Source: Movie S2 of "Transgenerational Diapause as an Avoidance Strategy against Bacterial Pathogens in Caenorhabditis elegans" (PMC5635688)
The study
The authors grow C. elegans for successive generations on plates of pathogenic or harmless bacteria, follow population growth and development, and count dauer larvae (a non-feeding larval stage that survives 1% SDS) in each generation.

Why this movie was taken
It shows the culture plate itself, with F2 (second-generation) animals feeding on Pseudomonas aeruginosa PAO1, before the animals are treated with 1% SDS for dauer counting. Companion movies show the same on Salmonella Typhimurium MST1 and on E. coli. In the standard assay, five L4 worms are placed on a 90-mm NGM plate seeded with bacteria at 20°C and the population is counted after 8 days. The strain is not stated for the movie, but is probably wild-type N2. Greyscale, single panel, no fluorescent marker mentioned. All plates have bacteria on them. Microscope settings, frame interval, duration and scale are not given; there is no printed clock or label. About half of the frames are duplicates.

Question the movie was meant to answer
What do the second-generation animals on the PAO1 plate look like, how do they behave, and where are they relative to the bacterial lawn?

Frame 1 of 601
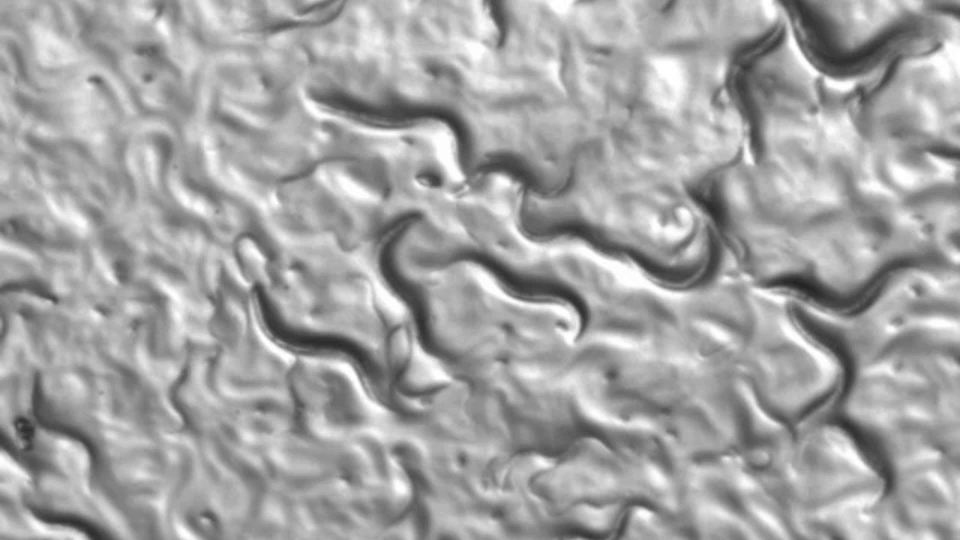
The system is a crowd of second-generation C. elegans living on *Pseudomonas aeruginosa* PAO1, which is both their food and a pathogen able to colonise the gut. A worm crawls on its side, passing dorsoventral bends along body-wall muscle that pulls against a pressurised, elastic cuticle, while the pharynx pumps and grinds bacteria. In other work, young larvae weigh food, temperature and ascaroside pheromone, through insulin and TGF-β signalling, to choose between reproductive growth and dauer, a thin, non-feeding larva with a sealed mouth and resistant cuticle. The experiment asks whether descendants of worms raised on a pathogen take that route; SDS will later reveal who did.

At this moment, many animals hold smooth S-shaped crawling postures and one is curled into a deep hook, so the population is established and its bodies are well toned, not limp or rod-straight. Body sizes differ, with stout worms beside slender ones, which suggests mixed developmental stages; slenderness alone cannot identify dauers. Several worms touch or lie end to end. Winding furrows about a worm wide cover the surface, probably tracks ploughed through bacteria, and no lawn edge is visible, so these animals are probably on the food. Movement and feeding cannot be judged from one frame.

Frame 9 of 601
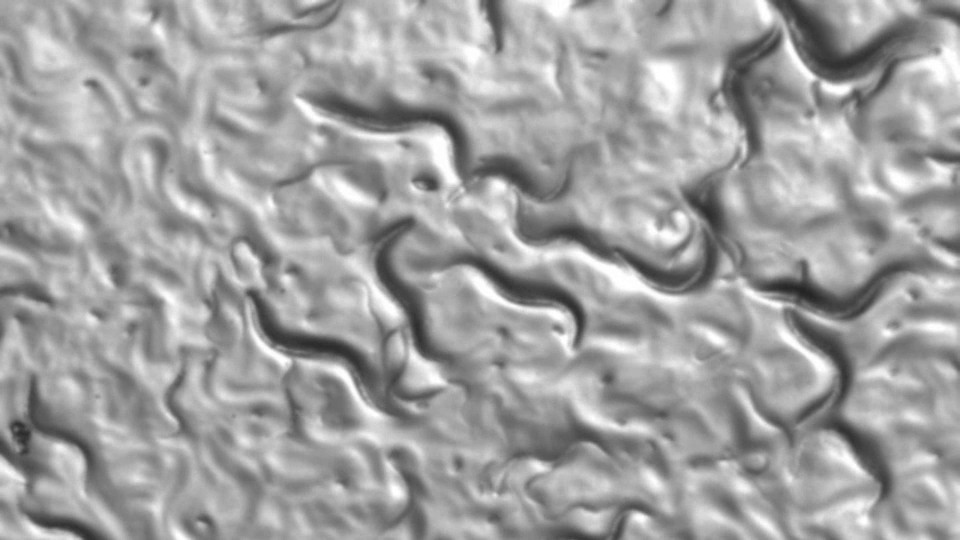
The worms mostly hold their body waves while a few tips make small local movements, so this short interval shows searching or repositioning rather than travel. The whole field shifts slightly together, probably plate or stage movement, and must not be read as crawling. Allowing for that, the worm in the middle extends and slightly uncurls its hooked tip while its trunk stays nearly in place. If that end is the head, this fits foraging: head and neck muscles can bend without launching a body wave.

The clearest event is beside the stout S-shaped worm at the right, where a thin tip first appears as a small bump and then stands out from its flank. A second, bent worm ends exactly opposite, at the other flank, and a faint line across the stout body joins the two. The tip is therefore probably the leading end of the bent worm sliding under or over its neighbour; a separate small larva is still possible. Feeding remains unresolved, and the steady trunks do not show sickness, because worms on food often dwell.

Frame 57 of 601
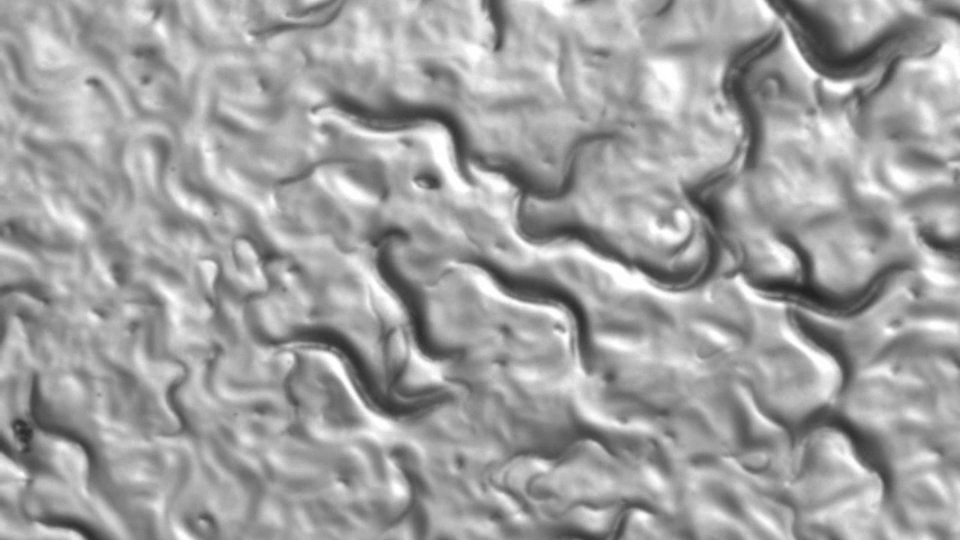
Several worms have now gone from local bending to slow crawling, each body sliding along its own wave. The worm at lower left draws its trailing end out of a furrow that stays behind empty while its opposite end lengthens, which supports reading the furrows as worm tracks. In other work, B-type motor neurons (forward) or A-type (backward) drive such alternating contractions, and in forward crawling each segment's bend triggers the next through stretch sensing.

The middle worm's hooked tip straightens further and leads as the trunk follows, so the earlier bending was probably the start of travel as well as searching. Heads are not resolved, so some worms could be reversing.

The tip beyond the stout S-shaped worm lengthens by nearly a fifth of a body length, while the bent worm on the other side draws its far end up its own furrow by about the same amount. Matched movement at both ends means that one worm is crossing its neighbour. The deeply hooked worm nearby hardly moves. This mix of slow crawling and near-rest fits animals on food, without showing feeding or illness.

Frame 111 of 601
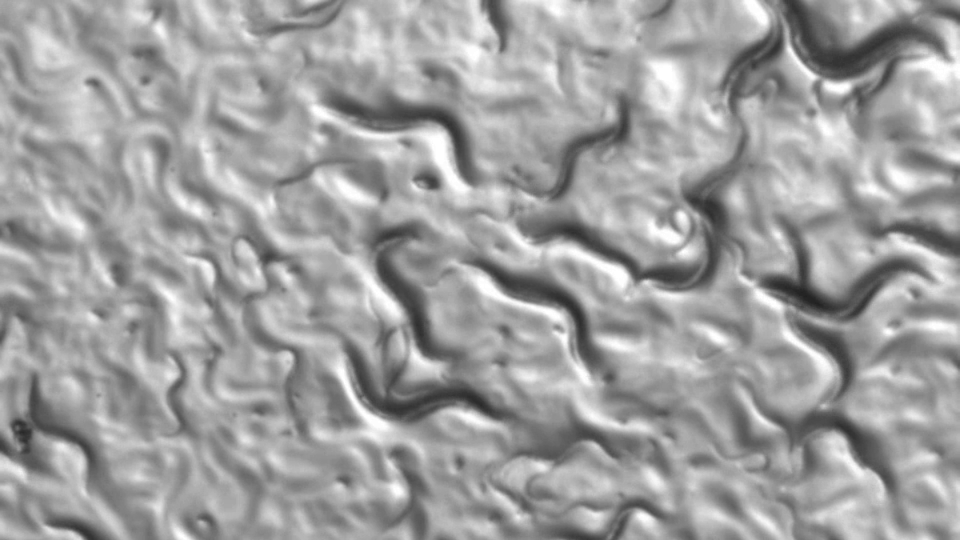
Crawling now carries several animals a good part of a body length, with the trunk following the path cut by the leading end. This low-slip motion is expected when a water film presses the worm into its groove, so muscle bending becomes thrust. The lower-left worm pulls further out of its furrow. The slender worm in the upper middle draws away from its stouter neighbour, and another, right of centre, slides up toward the large worm at the top, leaving a narrow groove. One more enters from the right.

The bent worm crossing the stout S-shaped worm changes direction. Its leading tip reaches furthest at about frames 81–89, about a third of a body length beyond its starting point, and then shortens, while its far end stops withdrawing at the same moment and slides back down the furrow. The whole body has switched from one crawling direction to the other. Only then does the S-shaped worm begin to shift along its own axis, so a push from it probably did not start the switch. A notch now breaks the deeply hooked outline, so my "one hooked worm" may be two animals end to end.

Coordinated locomotion is preserved in these worms, but feeding, infection and dauer identity remain unresolved.

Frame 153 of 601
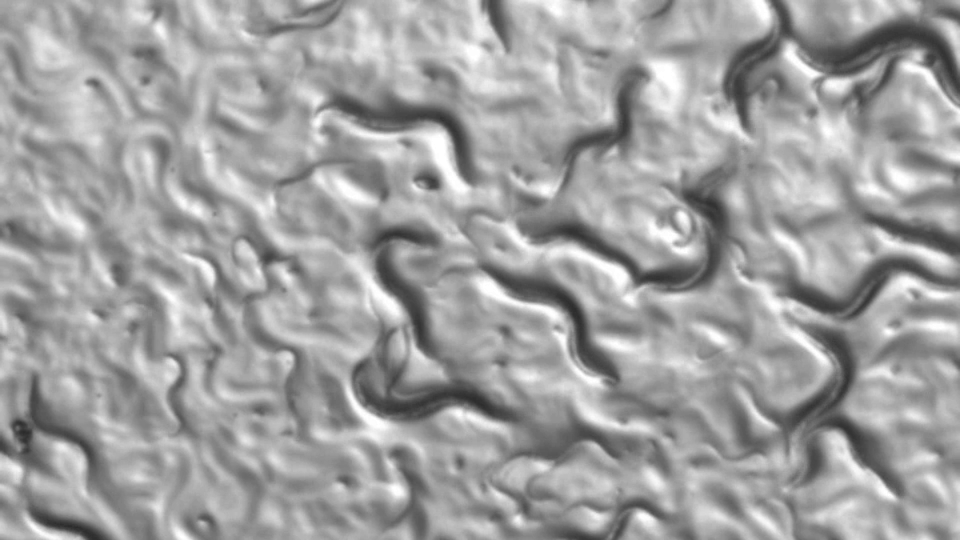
The bent worm keeps backing across the stout S-shaped worm until no tip projects beyond the far flank, while its other end pushes further down its old furrow. This is a sustained reversal of the first crawling direction along the same path. In other work, command interneurons such as AVA switch the motor circuit to backward crawling; since no head is resolved, either direction could be the backward one.

The S-shaped worm slides along its own path, drawing its near end out of the furrow, and the large worm at the top does the same. Below it, a slender tip advances back down the groove noted earlier, so that worm may also have reversed. The rest of that groove fades, presumably as the wet, soft bacterial layer relaxes, so shallow tracks may be short-lived.

Near the centre, one end of the lower worm curls tightly while its trunk stays put, resembling local searching. The deeply hooked pair remains still, so crawling and dwelling continue side by side.

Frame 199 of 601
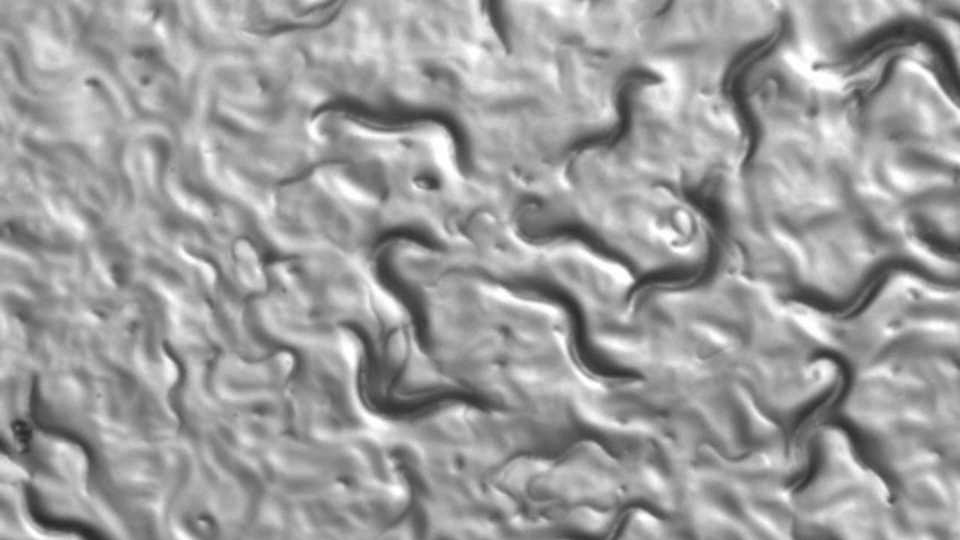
The population keeps crawling slowly, and some travel is now clearly whole-body. The slender worm below the large one at the top slides on toward the hooked pair, and its opposite end comes into view behind it. That strengthens the earlier suggestion that it changed direction, although without a visible pharynx, forward and backward crawling cannot be told apart. On the right, another worm backs out of view along its own path and leaves a groove, which is probably another reversal. Contact or chemical cues from neighbours could trigger such switches, but no trigger is visible here.

The bent worm now backs completely clear of the S-shaped worm, bringing its reversal to most of a body length, and then bends the end that had crossed into a tight hook. In other work, long reversals often end in a deep ventral head bend that starts a turn (PMC3614513), so this may be such a turn beginning. Meanwhile the lower central worm opens its loop and stretches the freed end outward. Such deep bends and recoveries need strong one-sided contraction followed by relaxation, so these muscles still work well.

A tapered tip now separates at the notch in the hooked outline, supporting two animals, one of which curls its far end; the pair is no longer fully still.

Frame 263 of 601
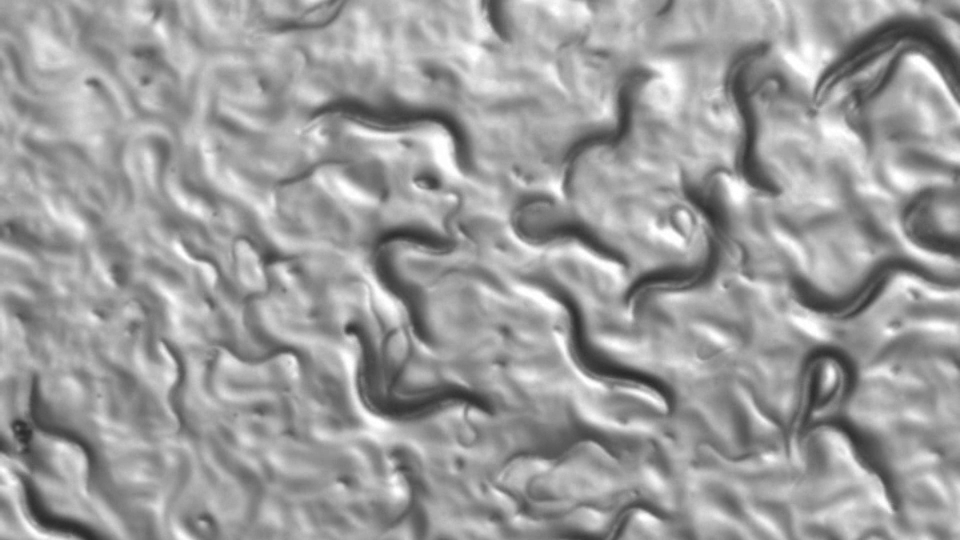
The crawlers now show two uses of the same body-wall muscle, steady travel and sharp turning. The middle worm slides on smoothly: its lower end advances while the opposite end draws along the same path and leaves an empty groove. The lower central worm, by contrast, only bends and extends its freed end while its trunk stays put. The slender worm below the large one keeps its new direction, and its leading end bends aside as it nears the hooked animal, possibly on contact.

The bent worm tightens its hook until it closes into a teardrop, and its hooked end then slides past its own trunk and out the other side. A deep bend straight after a long reversal, with the leading end sliding along the body, fits an omega turn, which in other work uses a deep ventral bend to reorient a worm (PMC3614513). The ventral side is not visible here, so the match rests on shape and sequence.

A gap opens at the notch, so the "hooked pair" is indeed two animals. Inside the hooked worm's curve a fine filament uncurls, and others appear beside two central worms, probably small larvae. Dauer status remains unknown.

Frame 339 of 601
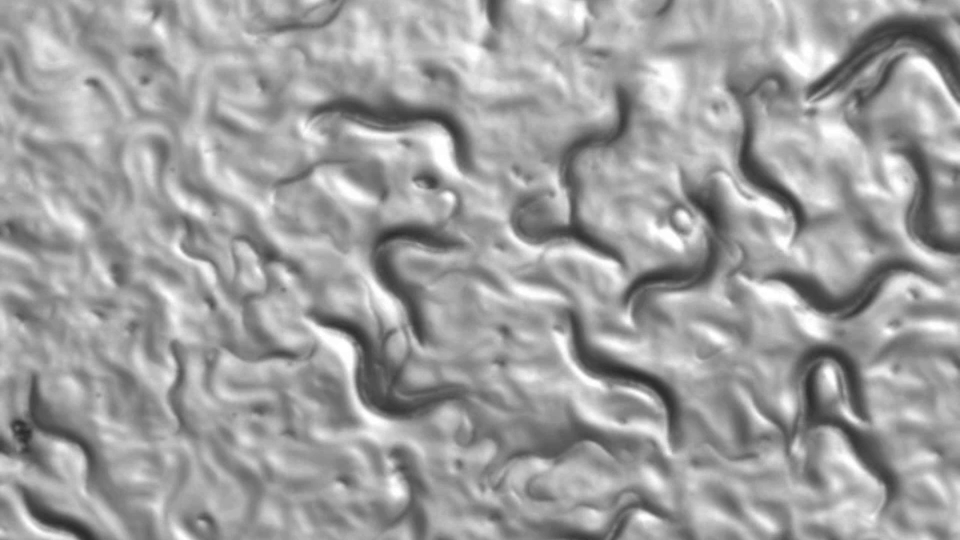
The bent worm now carries its turn through. Its trailing end slides out from the crossing point and is drawn up over the top of the arch, so the teardrop opens while the leading end heads away from the S-shaped worm it had first crossed. In an omega turn the bend stays nearly fixed while the body threads through it, as here. The turn is not clean: from about frame 305 the worm backs up briefly, and its rear end lengthens again along a wider arc until it meets the neighbour below.

Elsewhere, crawling brings neighbours together without stopping them. The slender worm that neared the hooked animal slides past its end, and its trailing end draws after it. The upper central worm advances until it meets the curled worm below. The lower central worm, which had been bending one end in place, now extends that end and draws the other in, so it starts back toward where it came from. At the right edge, a coiled worm opens into an S.

Contact therefore does not reliably halt these animals, though a few encounters cannot show how sensitive they are to touch. Feeding and dauer status remain unresolved.

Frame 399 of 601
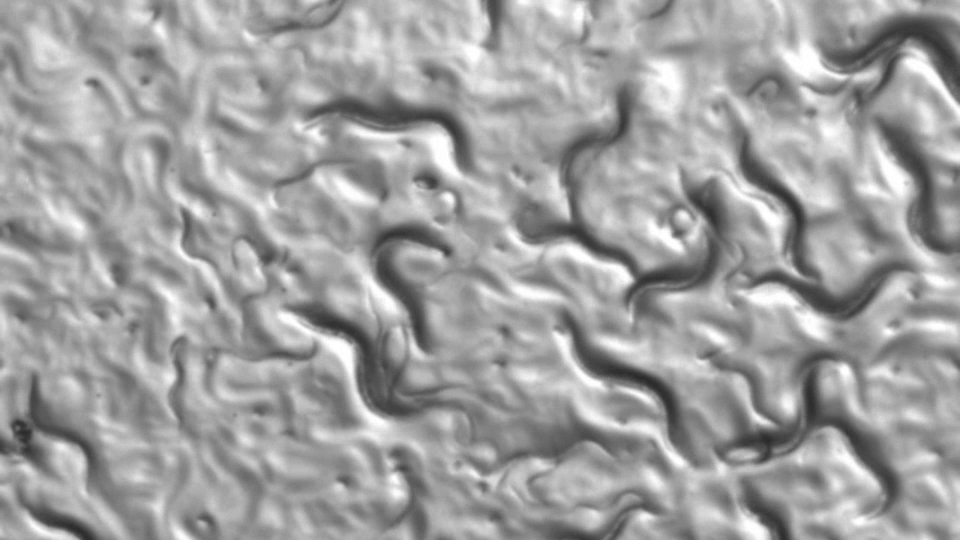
The worms keep converting body bends into slow travel, and crowding now makes bodies meet and overlap. The slender worm that passed the hooked animal slides steadily down its own wave until its leading end reaches the S-shaped worm below, while its trailing end draws after it. The curled central animal pulls its loop out straight as its other end extends to the hooked worm.

The worm that turned resumes its new direction. Its rear end is drawn back over the arch, leaving a pale empty groove, while its front end emerges on the other side and reaches across a thin, small animal, so two bodies now overlap there. The end that crossed the S-shaped worm at the start now leads away from it, so the reversal and deep bend together have reoriented the animal. That thin neighbour stretches out as they meet; thinness fits a young larva, but dauer status remains unknown.

The large worm at the top pulls back its tapered end, then bends it aside, perhaps a brief reversal and reorientation.

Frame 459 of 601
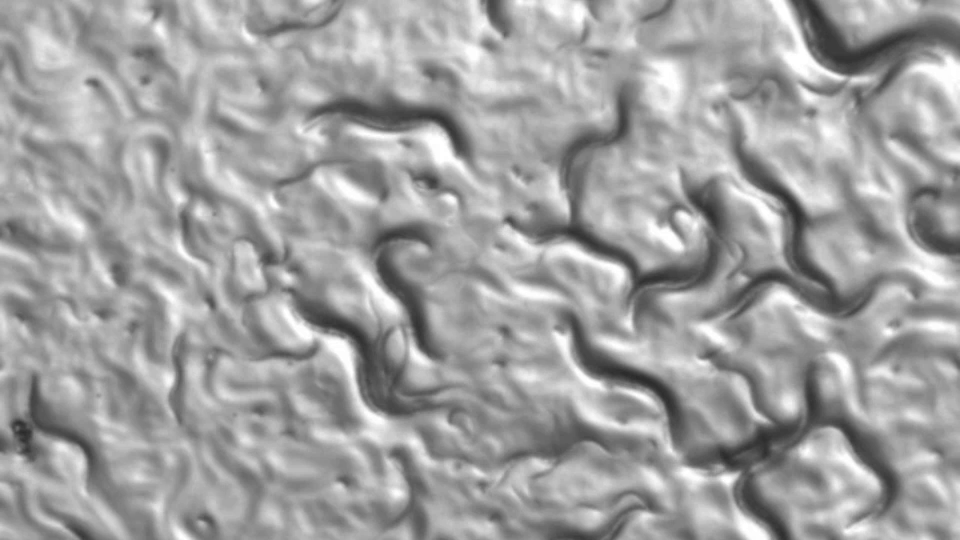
The worms keep crawling along their own body waves, and one animal now switches from gradual travel to an abrupt bend. At the right edge, a worm first draws its upper end down its own path, leaving a shallow empty groove, then curls that end into a tight hook late in the interval. One-sided contraction of body-wall muscle could produce this as a turn after a reversal or as local searching; since its head is not identified, I cannot choose.

The large worm at the top swings its tapered end round and extends it in a new direction out of view, supporting the earlier reading of reorientation. The slender worm keeps sliding in beside the S-shaped worm, which itself advances its opposite end and vacates a furrow behind it. Contact therefore need not stop either animal, though it might encourage movement.

Another worm pushes up into the overlapping pair, where bodies now meet or cross. These worms remain strong and coordinated, but this says nothing about gut infection.

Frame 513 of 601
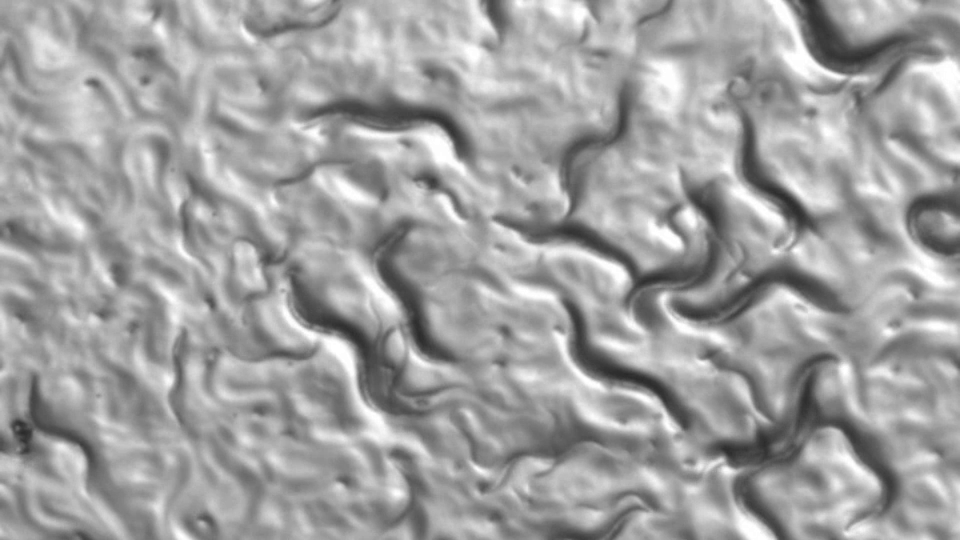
The slender worm now reverses out of its contact with the S-shaped worm. Its lower end draws back up its own path and finally curls aside, while its opposite end re-enters the groove behind it. Touch or a neighbour's cues could trigger such backing, but the worms had already overlapped for some time, so the cause is open; "contact need not stop either animal" holds only for some encounters. The S-shaped worm keeps sliding the other way, reaching toward the hooked animal as its rear vacates a furrow.

In the overlapping group, the worm that made the deep turn first draws its rear further off the arch, then reverses and pushes that end back over it, into a furrow it had left empty. Worms may thus reuse old tracks, probably because a ready-made groove resists sideways slip.

At the right edge, the tight hook closes into a near-ring, with no new heading yet, while the central hooked worm straightens its tip and slides away. Near the upper centre, a thin animal, probably a larva, lengthens into view.

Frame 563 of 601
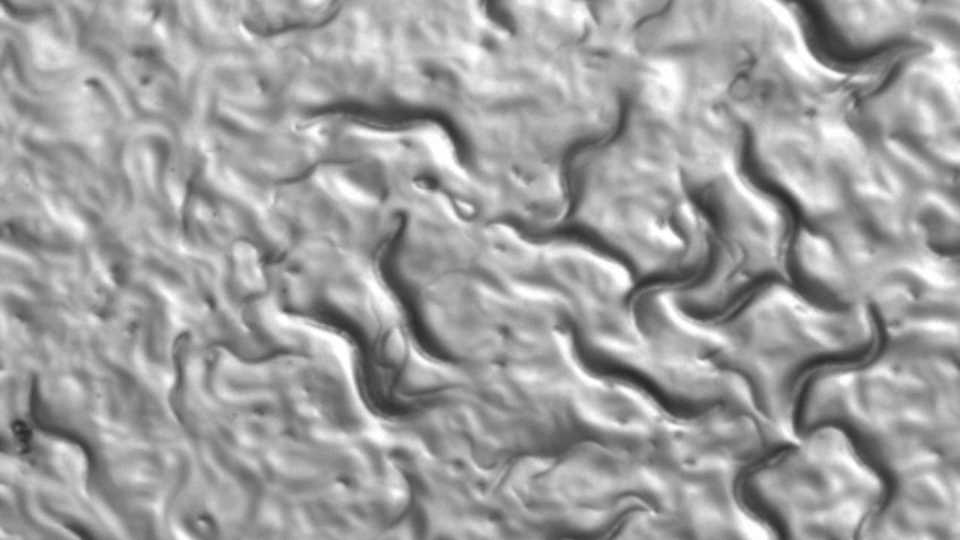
The worm that made the deep turn now crawls free of the overlapping group, turning a tangle into separate animals. It pushes its former rear end outward across open surface, then bends it up toward the S-shaped worm, while its other end slides along the same wave until a pale tip parts from the worm below. That parting confirms that bodies had overlapped here. The leading end does not turn down the pale old furrow beside the arch, which weakens my track-reuse idea: grooves may guide worms, but do not bind them.

The slender worm's retreat was brief. It uncurls its lower end and advances onto the S-shaped worm again, so renewed touch does not keep it away. In other work, neurons for different motor states, such as reversals and turns, inhibit each other, which makes the timing of such switches flexible (PMC7338056).

The lower central worm also turns back, withdrawing the tip it had extended. The ring-shaped worm opens and withdraws out of view, and the large worm draws in its rear end a little. A small, thin animal, probably a larva, curls into a loop near the centre. Locomotion remains coordinated; dauer status remains unknown.

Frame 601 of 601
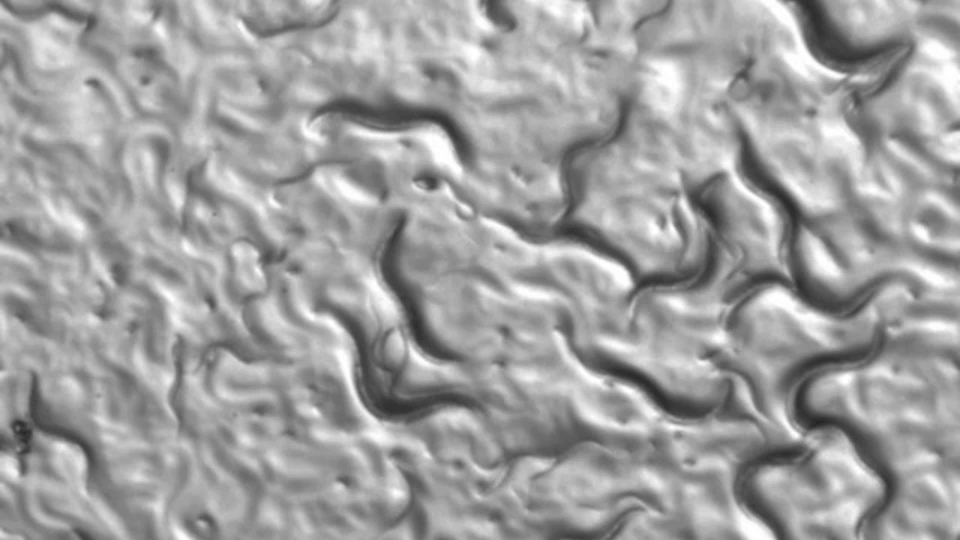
The S-shaped worm now reverses its earlier drift. It draws its end away from the hooked animal, finally bending that tip down, while its opposite end pushes out along the pale groove it had vacated. This restores some support for track reuse, in which an existing furrow probably guides a worm without binding it.

Its advancing tip reaches the end of the worm that had just crawled free, and that worm then retreats down its own path as its other end slides into the group it left. Contact comes first, so a touch-evoked switch to the opposite crawling circuit is plausible, though one encounter cannot exclude a spontaneous reversal.

The lower central worm continues its return, drawing one end out of a fresh groove while the other lengthens. The small looped larva tightens its loop. To the end, these animals crawl, turn and reverse with coordinated muscle, probably on the lawn, since no edge appears. Behaviour alone reveals neither gut infection nor dauer status, which the SDS test must settle.

